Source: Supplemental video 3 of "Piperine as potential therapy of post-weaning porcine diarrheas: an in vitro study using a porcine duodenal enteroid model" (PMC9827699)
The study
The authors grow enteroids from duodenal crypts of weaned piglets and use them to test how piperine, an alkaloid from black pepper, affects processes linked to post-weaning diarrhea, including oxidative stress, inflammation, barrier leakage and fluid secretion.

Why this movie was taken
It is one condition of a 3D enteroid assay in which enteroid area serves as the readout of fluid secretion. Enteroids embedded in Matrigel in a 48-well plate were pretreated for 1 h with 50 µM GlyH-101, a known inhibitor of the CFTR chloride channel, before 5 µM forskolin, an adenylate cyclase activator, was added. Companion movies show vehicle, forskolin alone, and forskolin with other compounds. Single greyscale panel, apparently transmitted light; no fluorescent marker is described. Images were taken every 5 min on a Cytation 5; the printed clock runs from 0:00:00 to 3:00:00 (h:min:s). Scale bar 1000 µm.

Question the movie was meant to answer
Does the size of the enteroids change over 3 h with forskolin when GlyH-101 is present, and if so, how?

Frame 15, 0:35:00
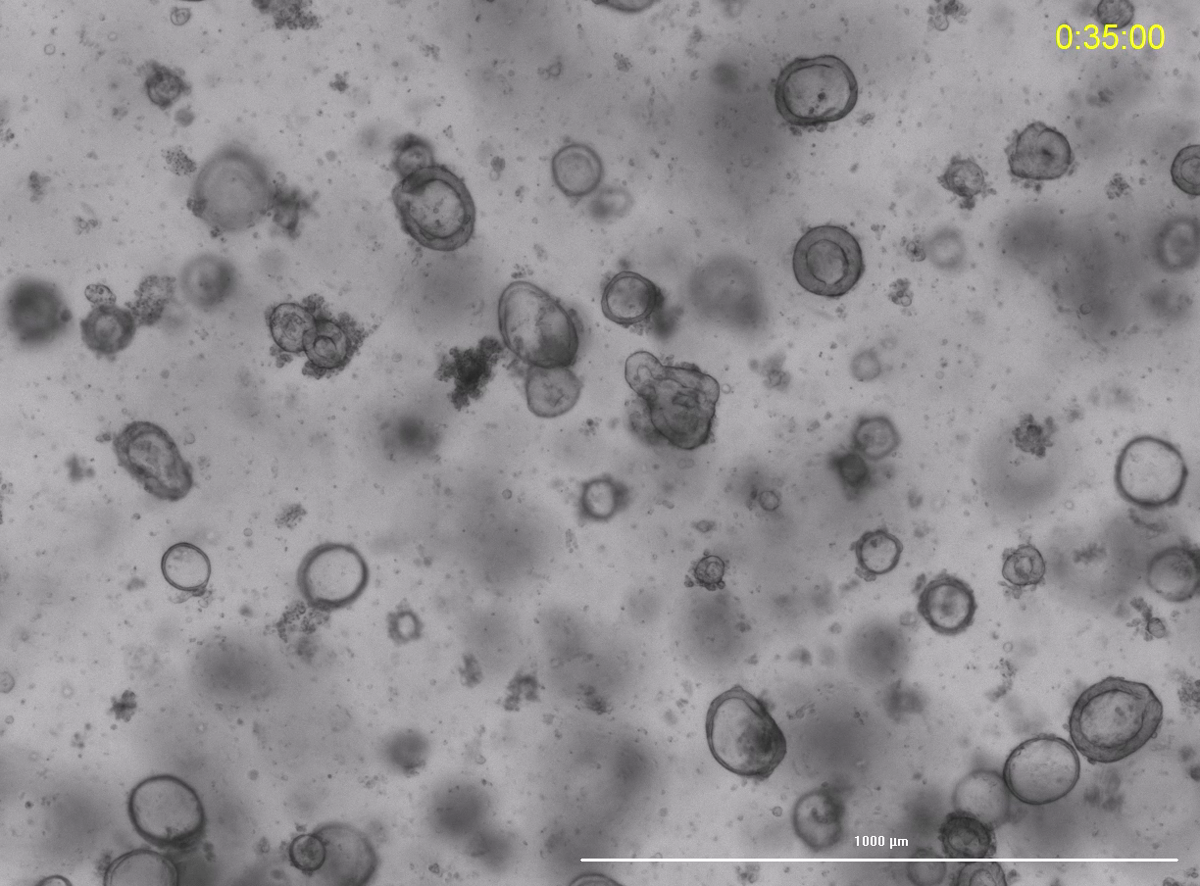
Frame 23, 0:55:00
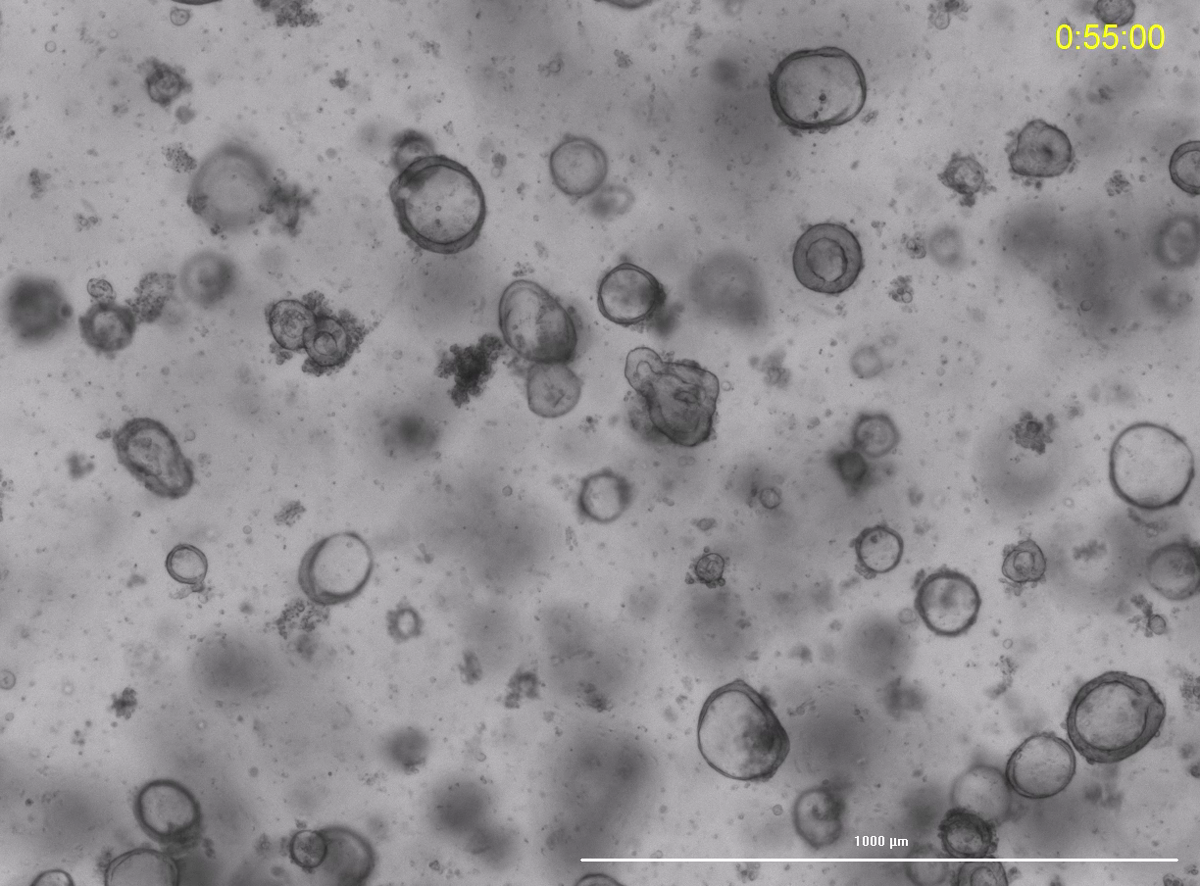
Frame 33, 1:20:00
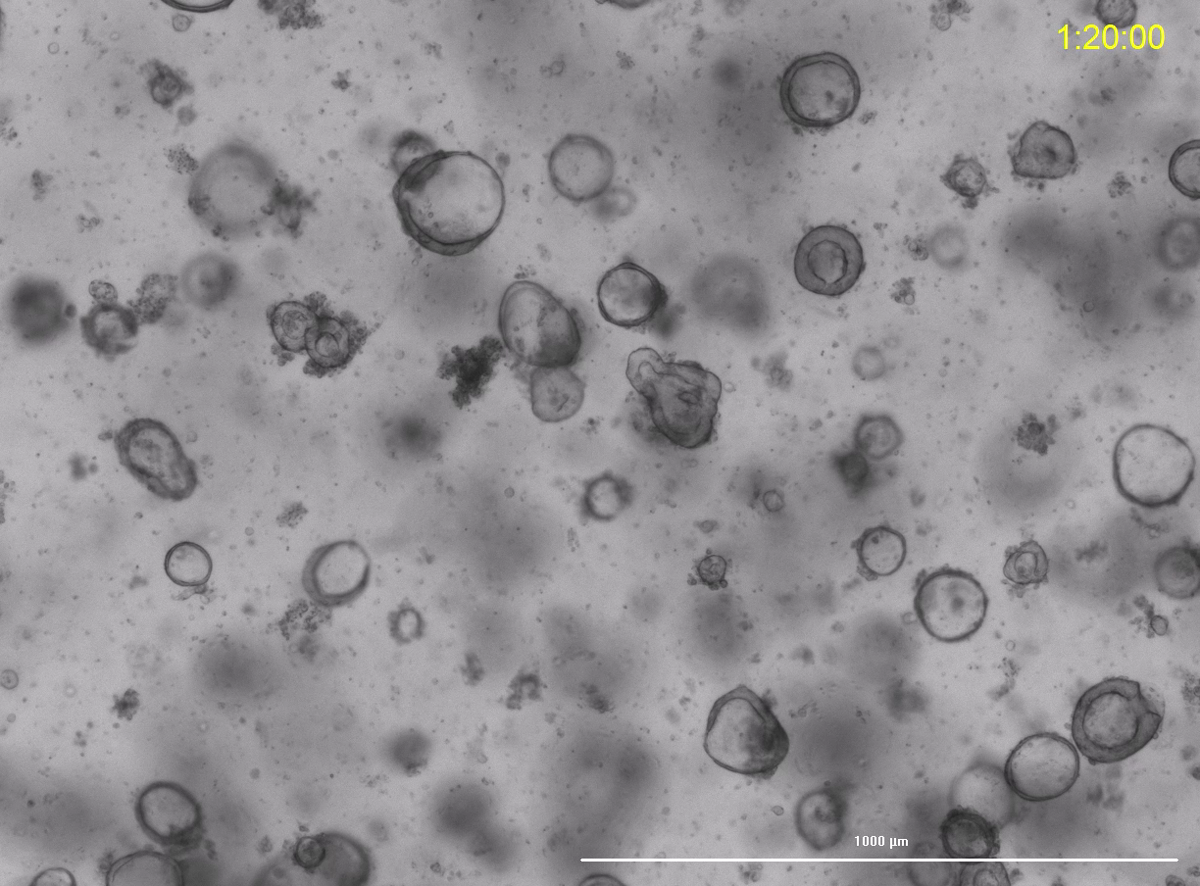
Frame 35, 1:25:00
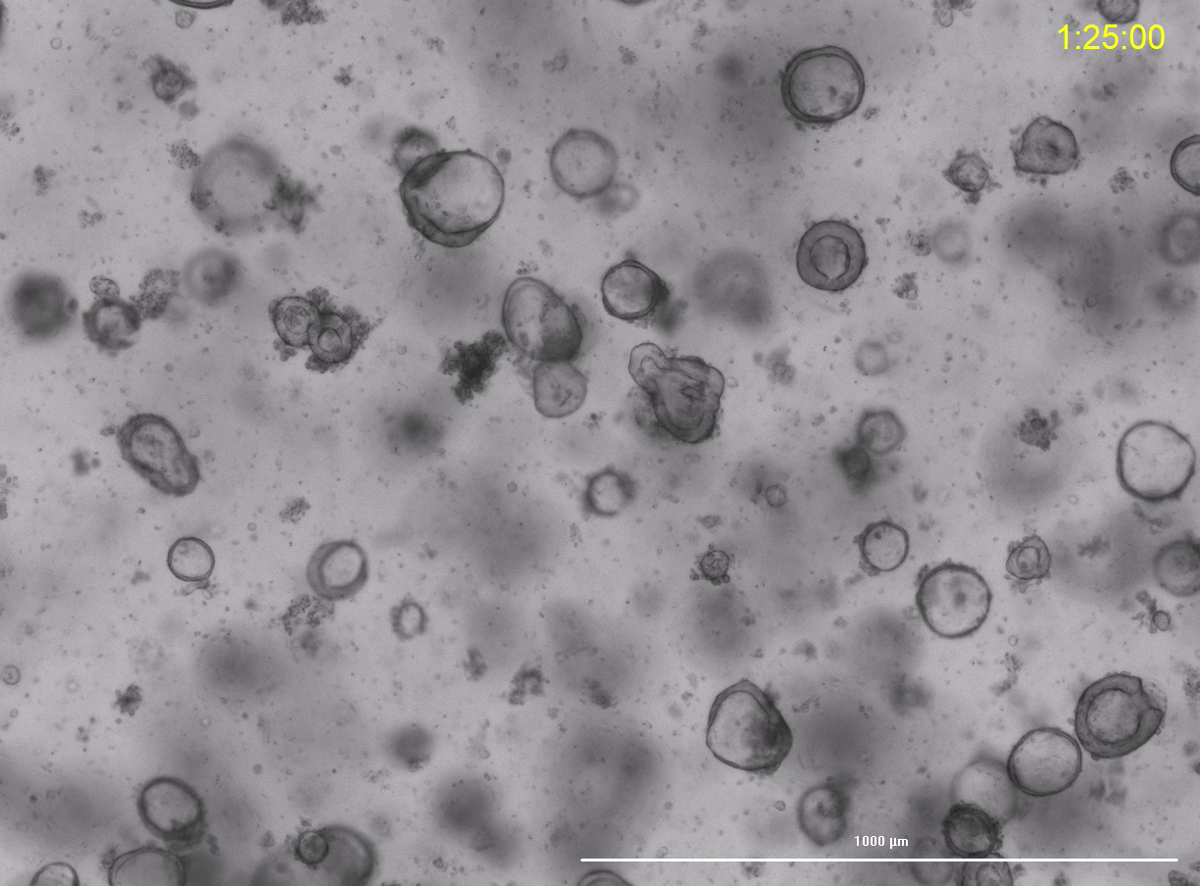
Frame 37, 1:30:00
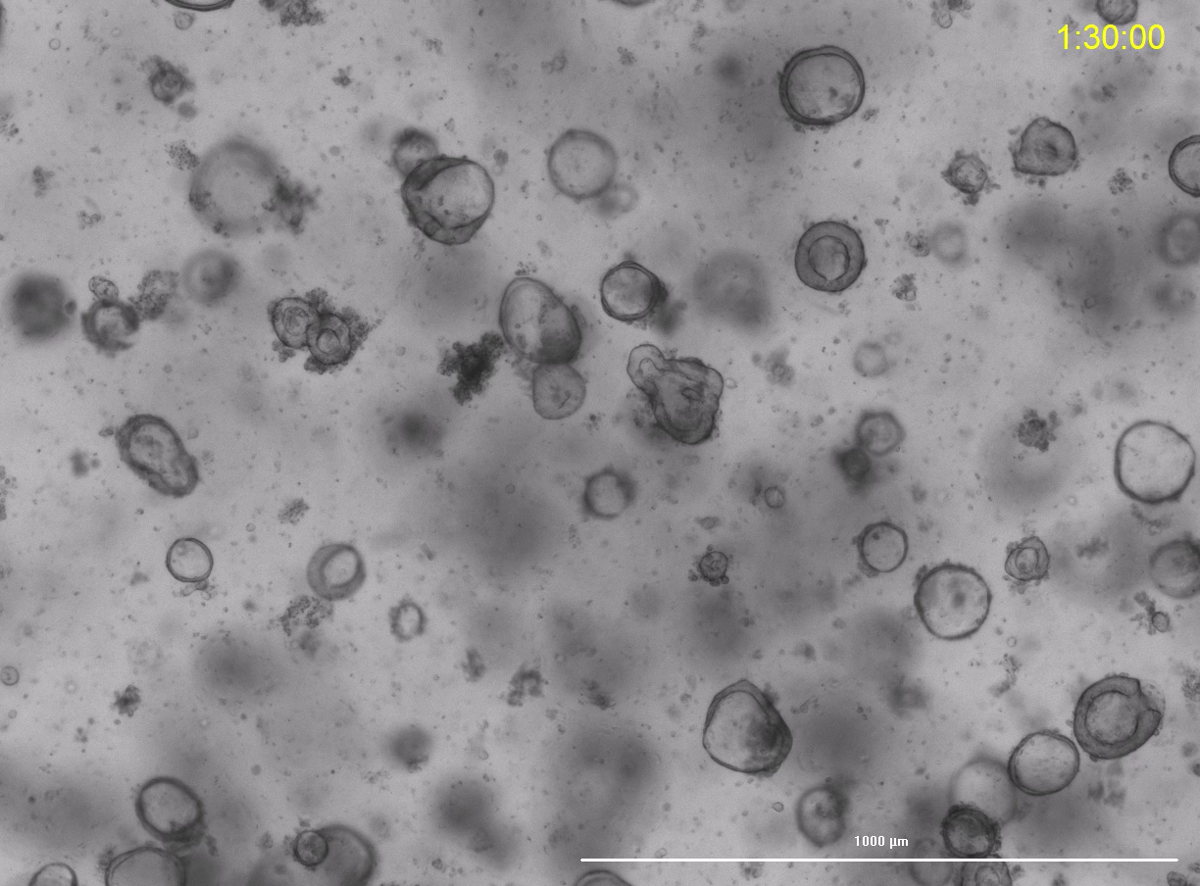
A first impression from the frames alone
Individual enteroids repeatedly fill, release fluid and refill within three hours of forskolin plus GlyH-101. Seen: the small cyst beside the large oval enteroid releases near 0:55, refills to about 122 µm by 1:20, declines to about 99 µm by 1:55, refills to about 141 µm and drops again by 2:50. Others complete at least one release and refill, out of step with neighbours. Established: pressure-driven inflation and rupture cycles occur in other fluid-filled epithelia, such as Hydra and blastocysts. Inference: duodenal enteroids behave as relaxation oscillators in which secretion loads the wall, a local opening unloads it, and repair takes tens of minutes. The assay design assumes monotonic swelling.

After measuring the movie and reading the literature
Swollen pig gut cysts burst and refill
In one movie, 9 of 13 tiny pig-gut spheres made to secrete fluid suddenly shrank and 6 of 13 refilled at least twice within three hours; collapse and re-swelling of pig gut spheroids was already published.

First, what is missing. No luminal tracer, junction marker, z-stack or fast imaging exists, so an opening and its repair cannot be tested here. The substitute I could run, conservation of wall volume across a drop, failed: apparent tissue volume fell in 7 of 7 drops, so single-plane volumes are biased.

What is seen holds. In the forskolin plus GlyH-101 movie, 9 of 13 traceable enteroids dropped by 6% or more in diameter and 6 of 13 refilled at least twice. The small cyst beside the large oval goes 136, 108, 124, 103, 145, 126 um, and the collapses are plain by eye. Drops start at scattered times, which argues against focus or stage artefacts. Against the broad wording, 4 of 13 never dropped, the cyst at the right edge could not be measured, the upper-left one never regained its peak, and the large oval only declined slowly.

The behaviour is not particular to GlyH-101. It occurs in 14 of 14 enteroids with forskolin alone, 10 of 10 with CFTRinh-172 and 15 of 18 with DIDS; 0 of 10 in vehicle and 0 of 15 in STa. The STa field swelled little, and outlines in the DIDS, vehicle and STa movies were not checked by eye. Counts in the other forskolin movies may be inflated by a glitch at the tracker's starting frame.

The likely explanation, inferred, is that secretion stretches the wall until it leaks, the wall closes and filling resumes. Faster filling goes with more drops in the pool and in two of four forskolin movies, not significantly in the other two. Slow declines may be reabsorption or contraction. 'Relaxation oscillator' is more than a few irregular cycles can carry.

The source paper plots 3 h areas only (Figs 6 and 7), and no passage on bursting was found. The phenomenon is nevertheless known: a 2021 pig study describes bursting in swelling assays, attributes it to rupture, reports re-swelling and supplies a duodenal movie. Pancreatic organoids do the same over days. What remains new is modest: repeated cycles under forskolin, counted per enteroid.

A hypothesis worth a replicate is that bursting masks partial inhibition. GlyH-101 enteroids filled more slowly than forskolin-alone ones (44 against 86% per hour, p=0.005), with no significant difference in 3 h area (p=0.09). But this is one well each, 15 comparisons none of which survives correction, and the endpoint itself leans the same way.

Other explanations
1. Focus or section change (about 5%). For: no z data, drift up to about 16 px, apparent tissue volume not conserved in 7 of 7 drops. Against: drops are asynchronous with nearby structures steady; 0 of 25 in vehicle and STa.
2. Segmentation error (about 2% for the phenomenon; some individual counts will be wrong). For: the tracker glitches at its starting frame (60 min) in vehicle; the FSK, CFTRinh and DIDS tracks start there too, so their counts may be inflated. Against: collapses are obvious by eye.
3. Reabsorption or active contraction without an opening (about 20% for some events). For: slow losses in #1 and #10; contraction squeezing fluid out cannot be told from passive rupture. Against: most counted losses take 5-10 min, though the event definition favours fast ones.
4. An effect specific to GlyH-101 (under 2%): 14/14 enteroids cycle with forskolin alone.

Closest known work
Nearest: PMC8235647 (opened), Vet Res 2021. Pig small-intestinal spheroids under guanylin or enterotoxin suddenly collapse because the epithelium ruptures and releases fluid, then 'swell again at later time points'; Additional file 2 is titled 'Porcine duodenal spheroid retains the ability to swell after bursting'. Same species, segment, phenomenon and explanation. Left as new: forskolin as the driver, more than one cycle within 3 h, and counts per enteroid across inhibitors.
PMC7903752 (opened), BMC Biol 2021: pancreas and cholangiocarcinoma organoids inflate, collapse and re-expand, with a rupture-and-reseal model; different tissue, days, no secretagogue in the passages read.
PMC11999871 (opened): lumen volume and crypt shape; cites Tallapragada 2021. PMC8419000 (Tallapragada) could not be opened, a lead only. PMC10937908 (opened): segmentation for forskolin swelling; no collapse passage among the words searched.

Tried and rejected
Fixed-centre tracker mis-traced #9 before 30 min; replaced by a bidirectional tracker. Excluded for bad outlines: main 3, 5, 11; FSK 0, 5, 11, 13; CFTRinh 2, 10, 11; the DIDS, vehicle and STa overlays were not shown to me, so those outlines were not checked by eye. Two counting rules disagree: FSK 61 drops in 14 (4.4 each) against 3.2 each; GlyH 21 in 13 (1.6) against 1.5. The order of the movies by total drops holds at 4, 6, 8 and 10%. Wall-volume conservation failed as proof of fluid loss. Searches for leak-limited forskolin swelling found no direct match.

